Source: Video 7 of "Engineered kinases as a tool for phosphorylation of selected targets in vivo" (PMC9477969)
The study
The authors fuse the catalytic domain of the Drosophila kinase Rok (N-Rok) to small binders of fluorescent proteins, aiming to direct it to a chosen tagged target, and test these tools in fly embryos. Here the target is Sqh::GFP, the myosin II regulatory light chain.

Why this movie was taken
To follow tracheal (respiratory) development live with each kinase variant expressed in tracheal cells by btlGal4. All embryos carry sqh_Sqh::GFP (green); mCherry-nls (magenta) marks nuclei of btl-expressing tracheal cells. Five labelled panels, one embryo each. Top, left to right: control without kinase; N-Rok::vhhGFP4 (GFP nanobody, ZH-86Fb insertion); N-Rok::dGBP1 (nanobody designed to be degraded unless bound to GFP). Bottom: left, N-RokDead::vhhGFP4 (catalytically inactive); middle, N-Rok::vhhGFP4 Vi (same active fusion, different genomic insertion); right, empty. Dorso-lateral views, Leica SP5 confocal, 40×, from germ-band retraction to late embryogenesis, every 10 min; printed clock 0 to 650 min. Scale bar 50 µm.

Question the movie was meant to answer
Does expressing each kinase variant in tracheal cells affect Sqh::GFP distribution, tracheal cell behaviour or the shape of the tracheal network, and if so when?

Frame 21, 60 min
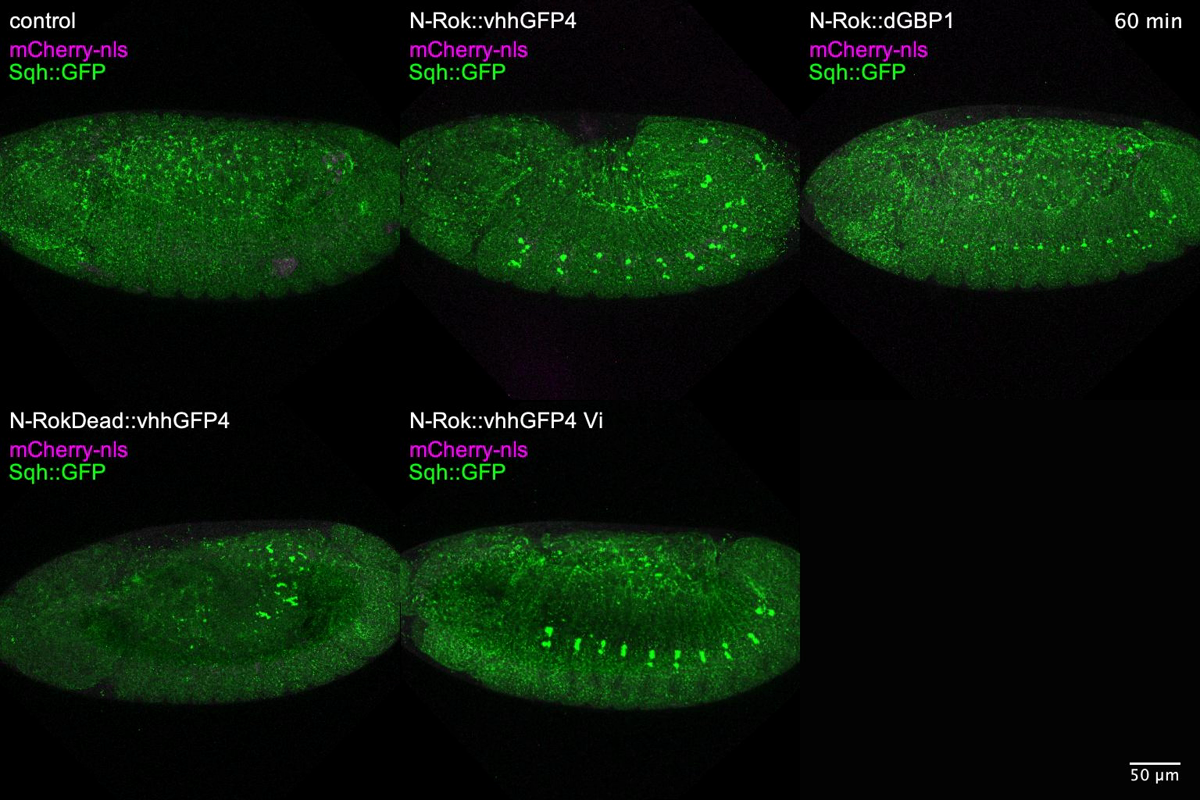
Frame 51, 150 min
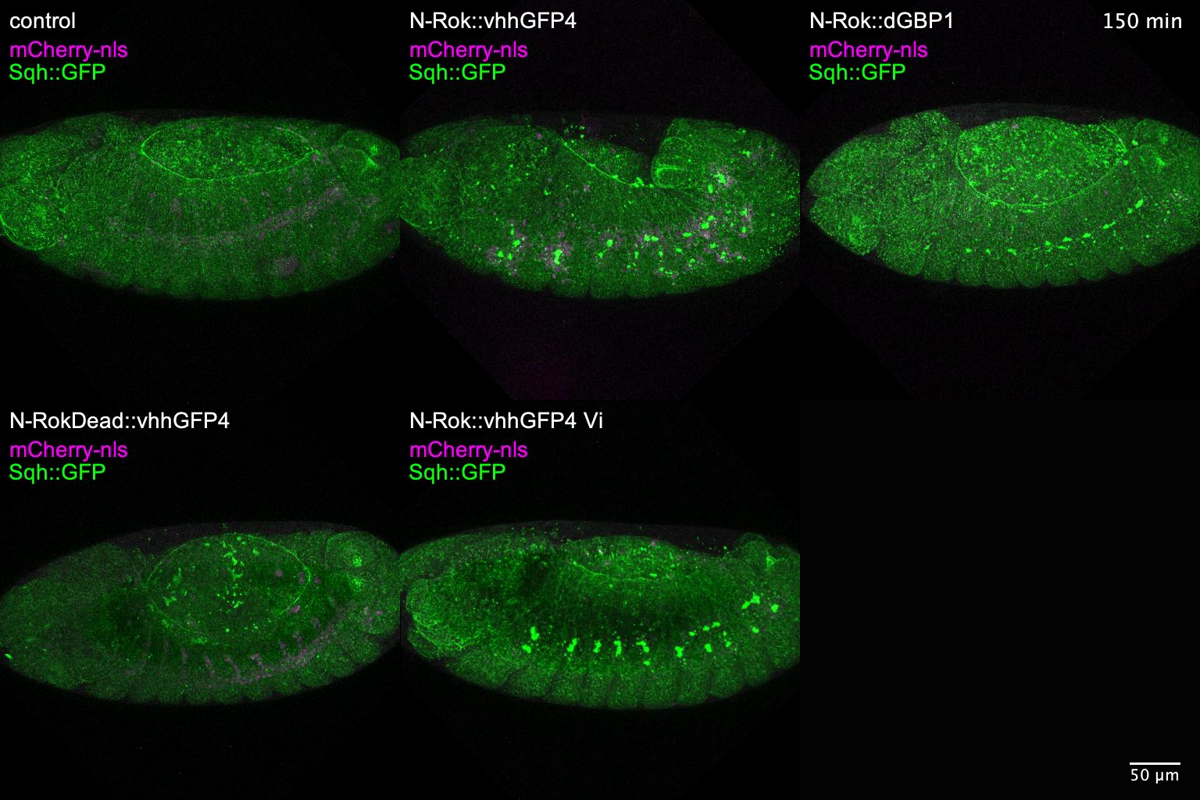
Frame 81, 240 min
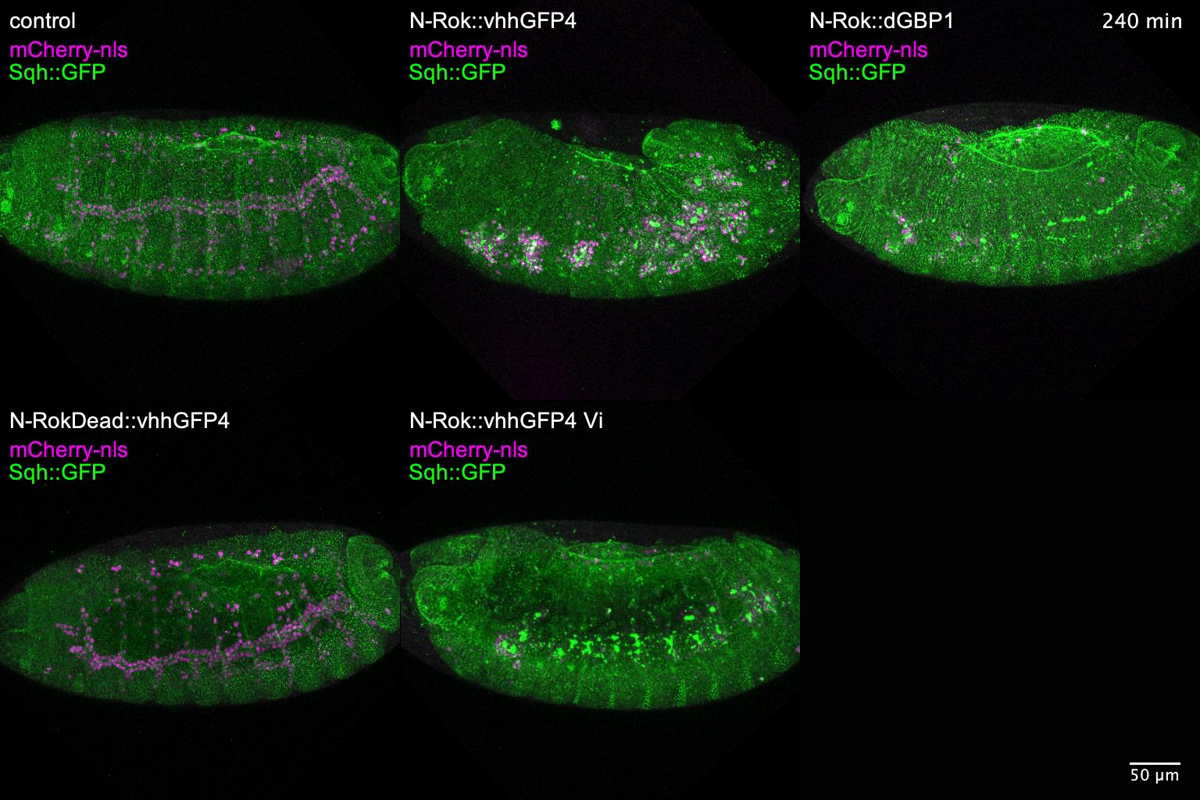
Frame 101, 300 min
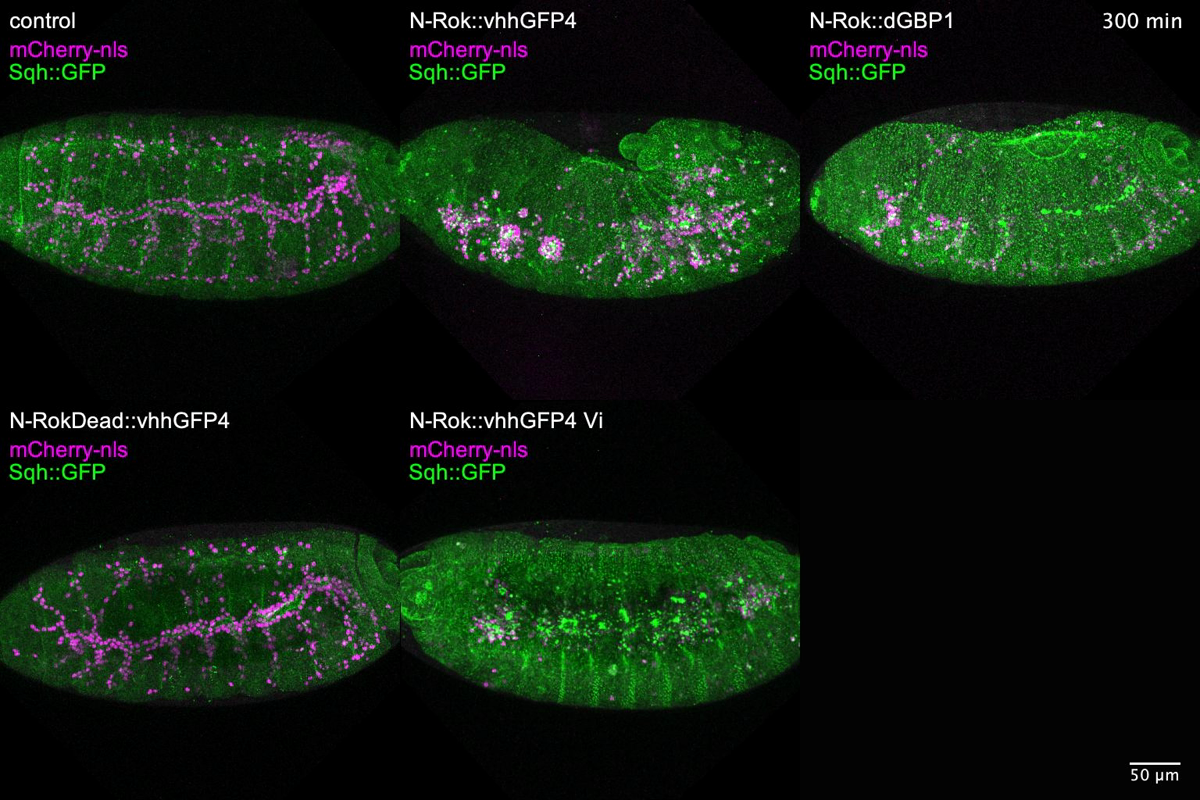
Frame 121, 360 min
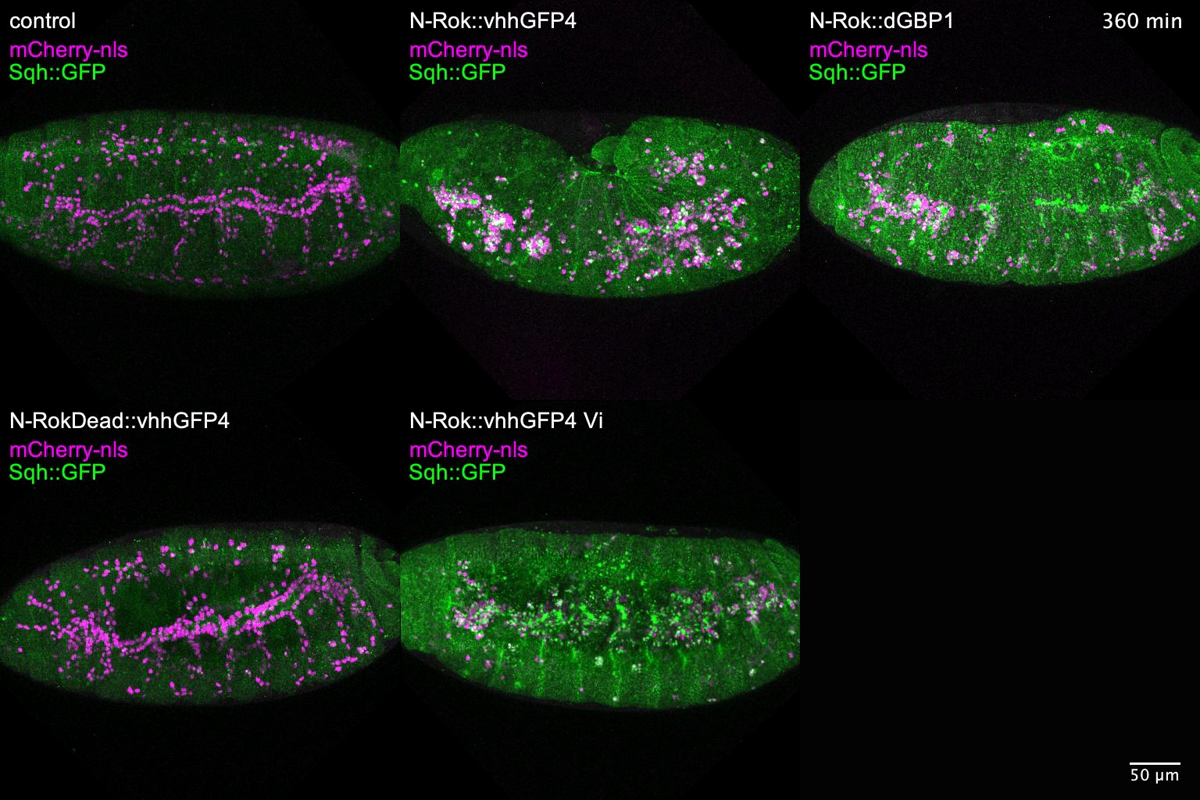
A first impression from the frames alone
Active kinase driven in the trachea goes with a stalled germ-band retraction and long-lasting Sqh::GFP lines converging on the dorsal fold. Frames: retraction starts, then the tail stays folded onto the dorsal side from about 60 min to the end. Sqh::GFP lines fan from the amnioserosa edge into the flank and later converge on the fold. Knowledge: btlGal4 is mainly tracheal, and retraction depends on epidermis and amnioserosa, so a tracheal driver should not obviously block it. Inference: about ten rigid contractile nodes per side could tether the germ band mechanically, or the kinase could be expressed or leak outside the trachea. Against simple tethering, Vi has larger foci and retracts fully. Unrelated injury remains possible with one embryo.

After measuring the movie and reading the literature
One kinase embryo fails to unfold its tail
In one of three fly embryos making a myosin-activating kinase under a tracheal driver (and in neither of two controls), the tail began to pull back but stuck folded over the back, with myosin-rich lines later pointing at the fold; one embryo cannot show that the kinase was the cause.

Cause first: it could not be tested. Siblings, kinase without Sqh::GFP, staining and laser cutting are all missing, and the one available check for kinase leak was negative. What stands is a description of one embryo.

During mid-embryogenesis the fly germ band, folded so that the tail lies over the back, pulls back to the posterior end. In Video 7 four of five embryos do this within about 60-100 min. The fifth, with active N-Rok::vhhGFP4 at ZH-86Fb, does not: 1 of 3 active-kinase embryos against 0 of 2 controls. Its dorsal notch deepens from 13 um to about 40 um by 120 min and stays there to 410 min; no other embryo exceeds 21 um at the sampled times, and all flatten. The tail was not stuck from 60 min, as first written. It went on moving posteriorly to about 120-150 min, stopped, then drifted forward by about 85 um. Frames are synchronous and continuous.

The Sqh::GFP lines are also real. From 180 min on they point to the fold (score 0.19-0.54), above every other sector of the same embryo at 8 of 10 times. They lose at 210 and 460 min, isolated sectors of normal embryos can score as high or higher, and the score at 60-150 min is inconsistent, so the early fan rests on the eye. Parallel dorso-ventral lines are normal; only lasting convergence is unusual. It is what one expects when epidermis is gathered at a trapped fold. At dorsal closure, active nanobody-kinase embryos in three other movies also gather stripes onto foci.

Why the tail stuck is open. Tethering by tracheal foci fits poorly: two of three embryos with foci retract, including Vi with equally prominent ones. The amnioserosa looks beaded and stretched at 30-60 min, then disappears under the fold, and its early loss is known to block retraction. But its Sqh::GFP is no brighter than in other panels, and no debris was counted. Off-target activity is plausible because this insertion is more toxic without GFP than Vi. Chance injury is at least as likely: two of nine controls were not counted as normal either.

The paper prints this embryo, fold and lines included, in Fig. 5b but discusses only the trachea. Nine live embryos of the genotype were imaged; I found no retraction score. Scoring the existing recordings, plus kinase without Sqh::GFP, would decide whether this is the genotype or one unlucky embryo.

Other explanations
1. Tracheal foci tether the germ band mechanically (about 0.10). For: large foci at placodes before and during the stall. Against: 2 of 3 active-kinase embryos with foci retract, including Vi with equally prominent foci; this tail still moved while foci were present. Foci size was compared by eye.
2. Kinase active outside the trachea (about 0.22). For: without a GFP target the ZH-86Fb insertion is lethal with tubGal4, enGal4 and daGal4, while Vi is wild type with daGal4 (btlGal4 not tested); it is the ZH-86Fb vhhGFP4 panel that fails. mCherry spots lie in the amnioserosa region in control and Dead, but may be underlying or contralateral tracheal cells. Against: no GFP rise in its amnioserosa; GFP clumps in Dead amnioserosa do not visibly match bright mCherry.
3. A change in placodes spreading to epidermis or amnioserosa without tethering (about 0.13). Untested.
4. Chance failure, injury or mounting (about 0.52). For: one embryo; 2 of 9 controls and 1 of 9 Dead were not counted as normal, reason not given; mounting changes severity of a related phenotype. Against: the embryo stays alive and mCherry accumulates to the end.
5. Imaging artefact, view angle or splice (about 0.03). Against: synchronous frames, continuous movement, notch in outline.

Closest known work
Nearest opened: PMC9477969 (source; Fig. 5b opened) shows this embryo's stalled fold without naming it, and reports ectopic cables, invaginations and dorsal-open with enGal4 at the later dorsal closure stage.
PMC9574642 (opened, passages): amnioserosa is required for retraction; U-shaped-group loss gives failed retraction and precocious amnioserosa disintegration. Same outcome, different cause (gene loss, not kinase).
PMC1552057 (opened, passages): activated DRok-cat lethal with early embryonic drivers; no retraction phenotype in passages seen.
PMC4508113 (abstract opening only): ferritin mutants with retraction and dorsal closure defects, showing that unrelated insults can do this.
PMC9148979 (abstract opening only): epidermal cells elongate under amnioserosa pull.
Left as new: only a timed description of one embryo's stall and return with persistent convergent Sqh::GFP lines. No match for a tracheal-driver or myosin-activation block of retraction in title/abstract searches, which is not proof of absence.

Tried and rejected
First outline measurement cut off the dorsal edge and gave zero notch everywhere; discarded and redone. Debris count above amnioserosa: essentially zero, no positive control, so shedding is not claimed. Amnioserosa GFP as a sign of leak: no excess in the failing embryo, though the measure registers bright pixels in Dead and Vi. Radial score at 60-150 min: inconsistent, so early convergence is by eye only. mCherry as a sign of amnioserosa expression: ambiguous in every panel. Other movies: begin after retraction.

